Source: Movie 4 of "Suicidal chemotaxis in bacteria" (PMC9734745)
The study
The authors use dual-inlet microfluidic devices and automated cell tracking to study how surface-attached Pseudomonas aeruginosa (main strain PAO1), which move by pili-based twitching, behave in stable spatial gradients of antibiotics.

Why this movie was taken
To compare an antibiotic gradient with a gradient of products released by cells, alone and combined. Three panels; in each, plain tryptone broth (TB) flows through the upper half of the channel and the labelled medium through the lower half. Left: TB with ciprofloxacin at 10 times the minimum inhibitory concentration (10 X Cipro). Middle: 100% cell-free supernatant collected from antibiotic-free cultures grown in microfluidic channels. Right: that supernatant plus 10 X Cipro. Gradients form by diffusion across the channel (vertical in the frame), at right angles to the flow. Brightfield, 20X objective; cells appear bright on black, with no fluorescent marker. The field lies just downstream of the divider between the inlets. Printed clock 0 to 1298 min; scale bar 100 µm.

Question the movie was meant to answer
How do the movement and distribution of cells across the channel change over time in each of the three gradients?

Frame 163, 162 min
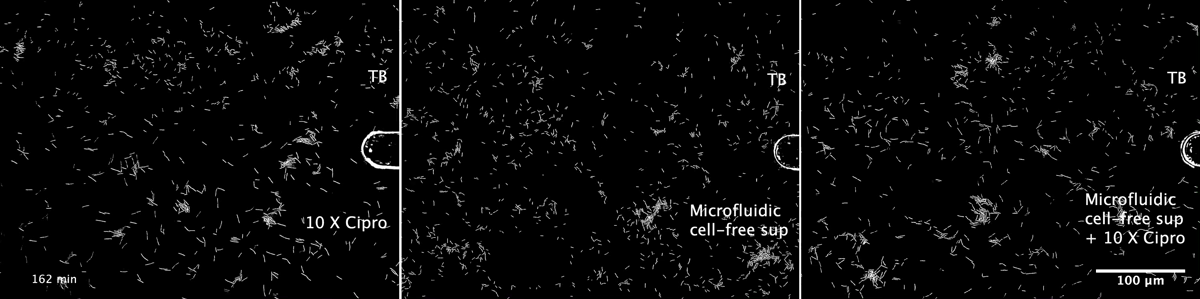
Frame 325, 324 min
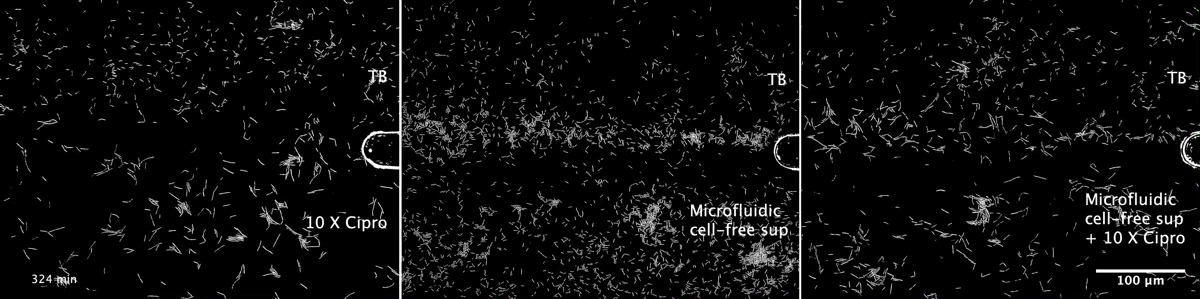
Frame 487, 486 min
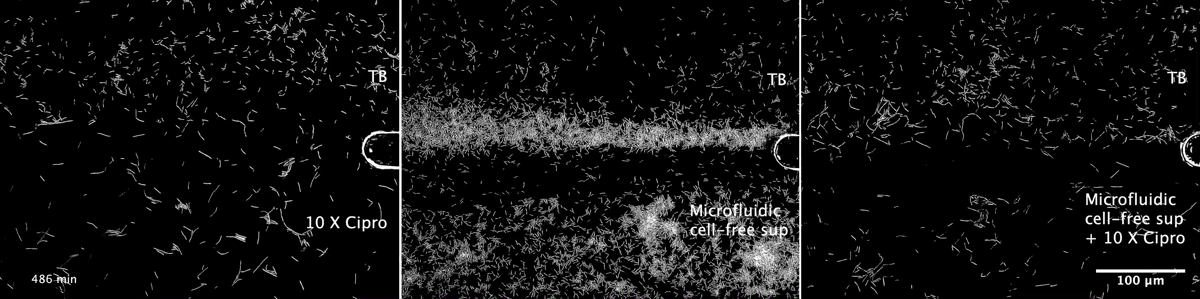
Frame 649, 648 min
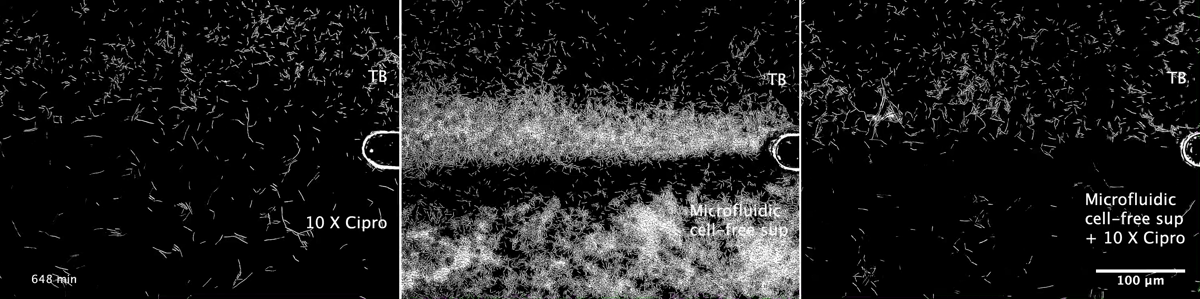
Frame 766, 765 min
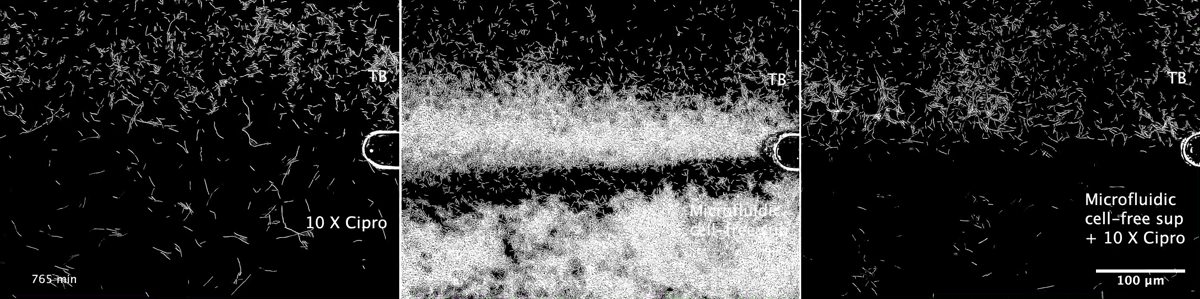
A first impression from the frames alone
Cells evacuate a strip that lies between two thriving populations. In the frames, a narrow strip beside the midline becomes nearly empty. A TB-side band thickens next to it, and cells deeper in the same supernatant multiply into microcolonies. The notes counted about three moves toward TB for each move toward supernatant within the strip. Toxicity or starvation should harm the deeper cells at least as much, so this is hard to explain as killing. Inference: cells respond to the steepness of the released-product gradient and move down it, while cells in uniform supernatant have no direction to follow. Avoidance of self-products on a surface could act as a density-dependent dispersal rule. Attraction to something fresher in TB, or weak attachment in the strip, remains possible.

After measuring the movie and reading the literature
Bacteria leave the supernatant edge for fresh medium
In one channel, surface-crawling bacteria moved towards fresh broth about three times as often as away from it, but only in a strip about 60 micrometres wide at the edge of a stream of used medium; the strip stayed thin while cells on both sides multiplied, and the paper already reports the movement and says nutrients may partly cause it.

Some tests the finding needs cannot be run here: no nutrient-restored supernatant, no pili mutant, no side swap and no dye. One that could be run, whether migration alone makes the gap, came out against it.

When used medium from bacterial cultures flows beside fresh broth, surface-attached Pseudomonas aeruginosa form a dense band on the broth side of the boundary, a sparse strip on the used-medium side, and growing microcolonies deeper in. The first reader saw this correctly. But the strip is not evacuated: its cover roughly doubles over 6.5 hours (0.028 to 0.064) while the band rises about 26-fold and the deep region about 9-fold. It fails to fill, and closes around frames 850-930.

The directional movement is real. Of 315 tracks beginning in the strip, 232 go towards broth; deeper in it is 260 of 513, and far into the broth 111 of 230. The bias appears in all four quarters of the data. Drift is about 10 µm/h 17-37 µm inside the used medium and near zero from 77 to 138 µm, though the deepest bin shows 3 µm/h. The ciprofloxacin-only panel lacks the bias; the combined panel has it.

Migration is probably only part of the cause of the gap. A model with measured drift gives a strip two to three times denser than observed, and looser linking does not find the missing drift. Slower growth or loss in the strip is likely, but cell elongation and disappearance were too noisy to show it.

What the cells sense is untested. The used medium was undiluted 16-hour spent broth, so nutrients run the opposite way, and cells climb tryptone gradients strongly. The bias lies towards the nutrient-poorer side, which fits relative sensing of a nutrient, but a threshold repellent or displaced interface fits too.

The paper is the nearest known work. It plots the movement in two repeats (Fig. S13), states the nutrient caveat and proposes that repulsion spreads cells from crowded places. I found no account of the strip or of position-resolved supernatant drift. A weak opposite lean on the broth side (160 of 270 tracks, p=0.003) hints at gathering at an intermediate mixture, but only one quarter is significant and the combined panel leans the other way. Overall: a true pattern, largely explained in the source.

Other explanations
1. Pure repulsion by self-products (about 20% as cause of the bias). For: repulsion from well-plate supernatant diluted with 80% broth against a water-matched control, two repeats. Against: here the supernatant is undiluted, the authors say nutrients probably contribute, and the bias is off-centre.
2. Pure nutrient attraction (about 25%). For: cells climb tryptone in both repeats, beta down to about 0.2-0.3 within hours; microfluidic supernatant also biases cells from the first time point, whereas diluted supernatant acts after 3-5 h. Against: deep supernatant gains cover at 0.23-0.40/h, against -0.03 to 0.19/h in far TB, so it is not severely depleted. Mixture: about 50%.
3. Slower growth or loss in the strip (5-10% as sole cause; about 65% as contributor). For: the two budgets above; elongation -0.07±0.14 and 0.00±0.08/h in the strip at frames 150-300, against 0.16-0.25 deeper. Against: that elongation gap is absent at other times (0.17-0.24 against 0.17-0.23 early; 0.07-0.09 against 0.03-0.15 late), and vanishing events are too few.
4. Toxicity rising with dose (under 5%): deeper cells at higher dose gain cover fast.
5. Tracking or display artefact (under 3% for the strip bias): fixed divider, null neighbouring zones, null ciprofloxacin panel, stable to link radius.

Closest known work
PMC9734745 (opened; source) is the nearest: same experiment, same direction, same nutrient caveat, same dispersal idea. Left as new: only the spatial detail (60 µm one-sided bias zone, gap and band).
PMC11371657 (opened, keyword passages only): P. aeruginosa twitching cells bias movement towards succinate through reversals, using spatial sensing; supernatant did not appear in the passages returned.
PMC5578741 (opening only): E. coli bidirectional thermotaxis with accumulation at intermediate values; swimming cells and heat.
PMC12339005 (opening only): natural source mixing attractants with indole as repellent; other bacteria and motility.
PMC11357200 (opening only): review of chemorepulsion.

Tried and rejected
Under-tracking of fast cells as the reason drift is too small: link radius 6 to 15 px does not raise drift consistently; 6-min sampling lowers it, so finer sampling than 3 min might raise it, untested. Stage drift and repeats: none. Vanishing-cell counts: too few. Line-crossing flux: broken tracks make it unreliable. Near/far split: no clear widening of the bias zone downstream, which does not support a simple diffusive gradient width. The model fits no single setting: uniform growth matches the band (0.68-0.78 against 0.71) but gives far TB about 0.24 against 0.046; graded growth matches far TB but gives the band 0.25-0.27. Searches found no closer paper; the authors' earlier twitching-chemotaxis paper (ref. 23) was not returned.

